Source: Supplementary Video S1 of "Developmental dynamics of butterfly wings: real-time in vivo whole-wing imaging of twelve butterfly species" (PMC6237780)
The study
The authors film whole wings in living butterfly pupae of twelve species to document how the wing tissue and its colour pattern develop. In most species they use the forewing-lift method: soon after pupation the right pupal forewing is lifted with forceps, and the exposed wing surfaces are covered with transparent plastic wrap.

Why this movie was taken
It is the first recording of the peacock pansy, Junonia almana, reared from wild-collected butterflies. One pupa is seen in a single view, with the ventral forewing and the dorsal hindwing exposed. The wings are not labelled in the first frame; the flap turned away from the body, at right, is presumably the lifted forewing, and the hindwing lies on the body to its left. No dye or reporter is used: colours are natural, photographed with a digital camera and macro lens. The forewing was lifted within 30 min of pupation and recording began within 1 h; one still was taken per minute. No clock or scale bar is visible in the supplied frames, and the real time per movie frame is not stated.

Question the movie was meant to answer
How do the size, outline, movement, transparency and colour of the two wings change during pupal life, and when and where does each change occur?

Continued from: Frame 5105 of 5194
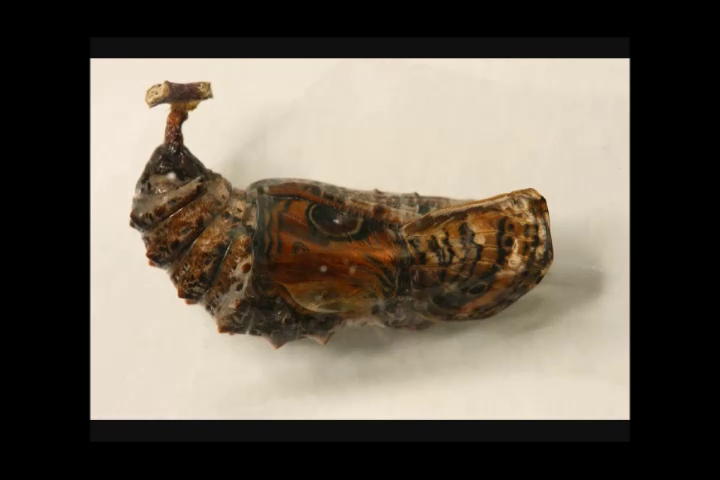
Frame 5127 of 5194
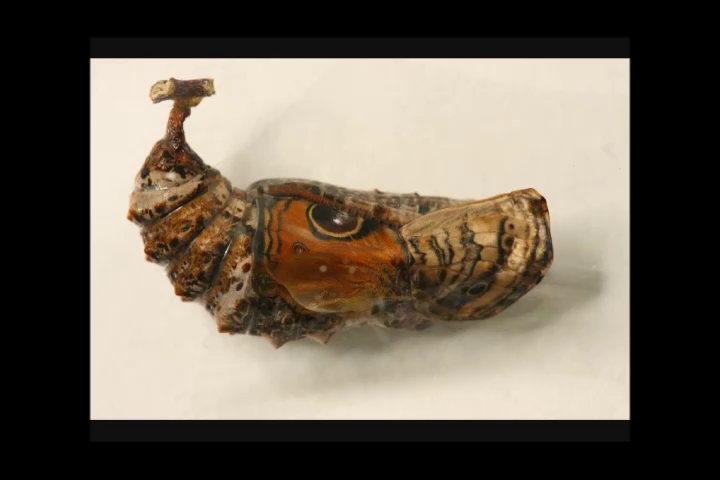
The finished scales are still drying, and different wing regions clear at different times. On the hindwing, the large eyespot's ring changes from dull olive to clear buff and the orange around it brightens. On the forewing, the leading edge stays brown at first, then turns streaky and finally pale buff, while the ground between the bars lightens to cream. Every pattern element keeps its place, so this is probably air replacing fluid around existing scales rather than new pigment, which supports the drying explanation. The forewing's trailing basal area remains dark and may still be wet.

The abdominal tip changes early, from near-black to translucent amber, and the segments ahead of it also become paler. The pupal cuticle has probably separated from the adult there, with air entering the gap or the adult abdomen drawing forward; slight shifts of the tip and its support fit body movements. Neither wing expands, and the case has not visibly split.

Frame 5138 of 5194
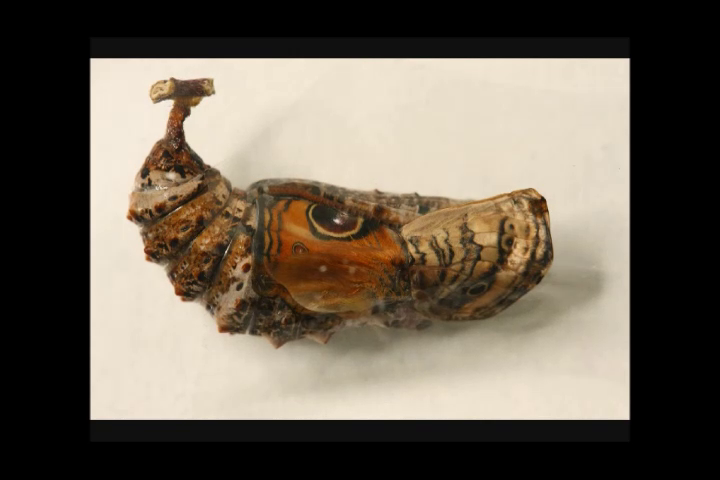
The fully patterned wings are still clearing, though more slowly and unevenly, and the body is quiet. On the hindwing, the large eyespot's buff ring and the orange between it and the distal marginal lines keep growing paler, probably as a little more air reaches the scales. The forewing's leading half has nearly stopped changing. Such a regional difference is hard to explain by lighting alone. Eyespots, bars and hair-like scales keep their places, so no new pigment pattern is being added.

The forewing's trailing basal area and the hindwing's brown central streak stay dark while neighbouring regions are bright. They may still be wet, but their persistence makes it equally possible that they are darker scales or dark tissue showing through.

The abdomen holds its lengthened posture and its tip stays amber, so the earlier stretching and paling were lasting changes. Neither wing expands, and the case shows no split.

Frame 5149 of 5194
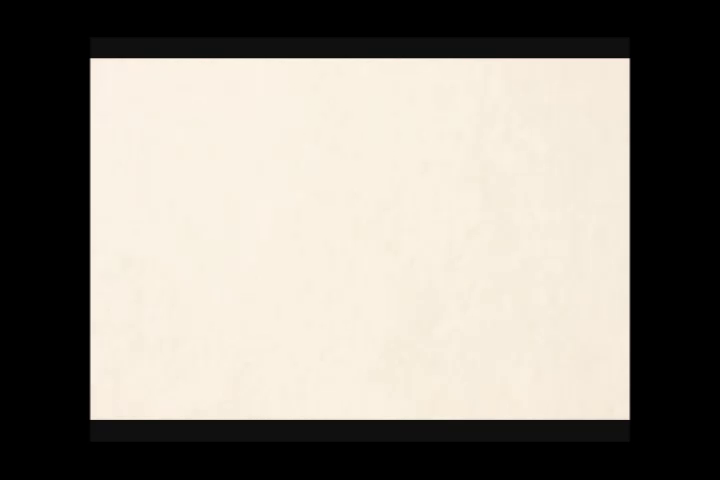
The pupa has left the view, so its wings and adult can no longer be followed. Within a few frames of the last quiet view, the body, both wings, the cremaster and the piece of support it gripped are all gone, leaving only bare background with no empty case, fluid or butterfly.

Emergence alone would not explain this: a butterfly that ecloses normally leaves its split pupal case attached to the support. The whole preparation was therefore probably moved, or it fell, perhaps as the adult struggled inside, or the recording was cut. Emergence could have happened in the gap before the remains were removed, but the frames do not show it.

The last state seen is a pupa with fully coloured, unexpanded wings, a lengthened abdomen and no visible split. Drying scales and the stretched abdomen suggested readiness to emerge, but whether this individual succeeded, and whether its lifted forewing could expand, remains unknown here.

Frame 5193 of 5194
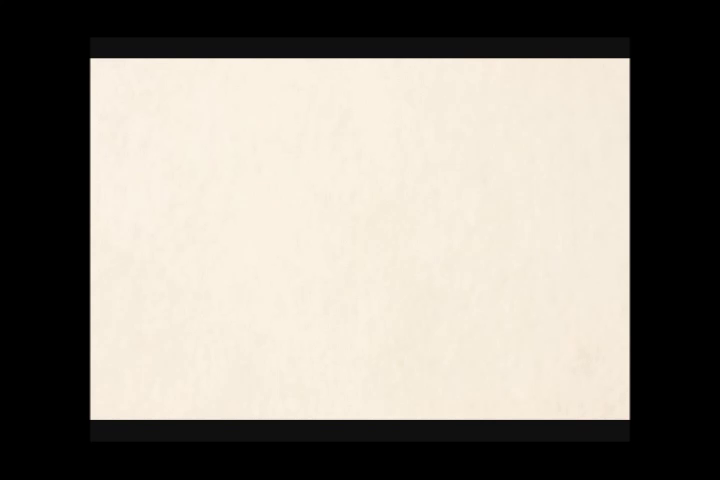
The pupa does not return before the recording ends, so this interval adds nothing about its wings. Only bare background remains, with no butterfly, shed case or meconium, the waste fluid butterflies normally release after emerging. Their absence does not show that emergence failed, because the view covers little beyond where the pupa hung, and an adult or a fallen preparation could lie outside it. The lasting emptiness does make a brief displacement or a swing out of view unlikely, and fits removal or a fall better.

The developmental record therefore stops at a pupa whose hindwing and forewing had completed their visible colour patterns, with scales probably drying, but had not expanded. Expansion normally follows emergence, when haemolymph is pumped into the soft wings, so its absence here does not indicate a defect. Whether this adult emerged, and whether its lifted forewing could still unfold, stays unresolved.

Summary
Each pupal wing is a thin two-layered epithelial sac, supplied by tracheae and haemolymph, whose scale cells build cuticle and then pigment on a prepattern. Tracheae first became clearer (frames 1-595). The hindwing then pulsed, its tracheal tree jerking toward the margin and back at least 17 times between frames 433 and 1684, and was nearly still by about 1800. Meanwhile the forewing's inset margin crept inward by 1244, then moved outward as the outer border withdrew from the case, and the two met by about 1720. This is probably adjustment of separate ventral and dorsal epithelia. The hindwing whitened from about 1550, probably as unpigmented scales grew; the forewing's leading half followed (2487-2840) and pleated (2487-3136).

Hindwing colour began just before frame 3796 with the small eyespot. Orange-red, probably ommochrome, filled most of the wing by 4203. Dark pigment, probably melanin, followed from 4203-4401, and forewing bars appeared by 4566, strengthening from base to tip by 4731. Hindwing contrast fell by 4962, then returned abruptly before 5105, probably because air replaced fluid around finished scales. The pupa was gone by 5149. Neither emergence nor adult wing expansion was seen.

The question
The movie answers this partly. Colour is clearest: hindwing eyespots and orange come first (3796-4203), dark elements next (4401-4566), and the forewing pattern later (4566-4731). Transparency falls first in the hindwing (from about 1550), then in the leading half of the forewing (2487-2840), and neither becomes fully opaque at this stage. Movement is concentrated in the hindwing before whitening; no comparable pulses were found later. The forewing's distal edge ends short of its case after 1720, and its visible outline then stays nearly fixed while the sheet pleats. Without a clock or scale bar, real durations and areas cannot be given, and only one pupa was filmed here.

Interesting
1. Hindwing pulsing ended as whitening began (1550-1800). In *Junonia orithya*, contractions also fade as the tissue turns grey-white, and wing tissue or flight muscle may drive them (PMC3931798). The timing is clear, the link uncertain. Relaxing flight muscle or wing epithelium separately, while tracking scale growth, would test it.

2. The forewing's inner and outer borders moved in opposite directions before meeting (1450-1720), and the sheet later pleated inside a fixed boundary (2487-3136). Two epithelia matching in size, as in a lycaenid (PMC8320941), followed by area growth in a confined case is probable, but lifting may have altered fluid and tension. Optical sectioning of lifted and undisturbed forewings, with cell-area measurements, would separate these.

3. The hindwing's trailing sector pigmented late, behind a fairly sharp boundary (4203-4401). A vein-bounded compartment may mature its scales later. The delay is clear, its cause uncertain. Staining for selector proteins such as Engrailed or Invected, with staged pigment-gene expression, would test this.

4. The hindwing pattern dimmed by 4962 and reappeared before 5105. A second *J. almana* pupa in the study's companion movie did the same. Fluid may have wetted finished scales, then been displaced by air. Clearing began at the forewing's distal patches before the abdomen visibly lengthened, so that stretching did not start it. I am moderately confident; wetting and drying dissected wings, and filming unwrapped pupae, would test it.

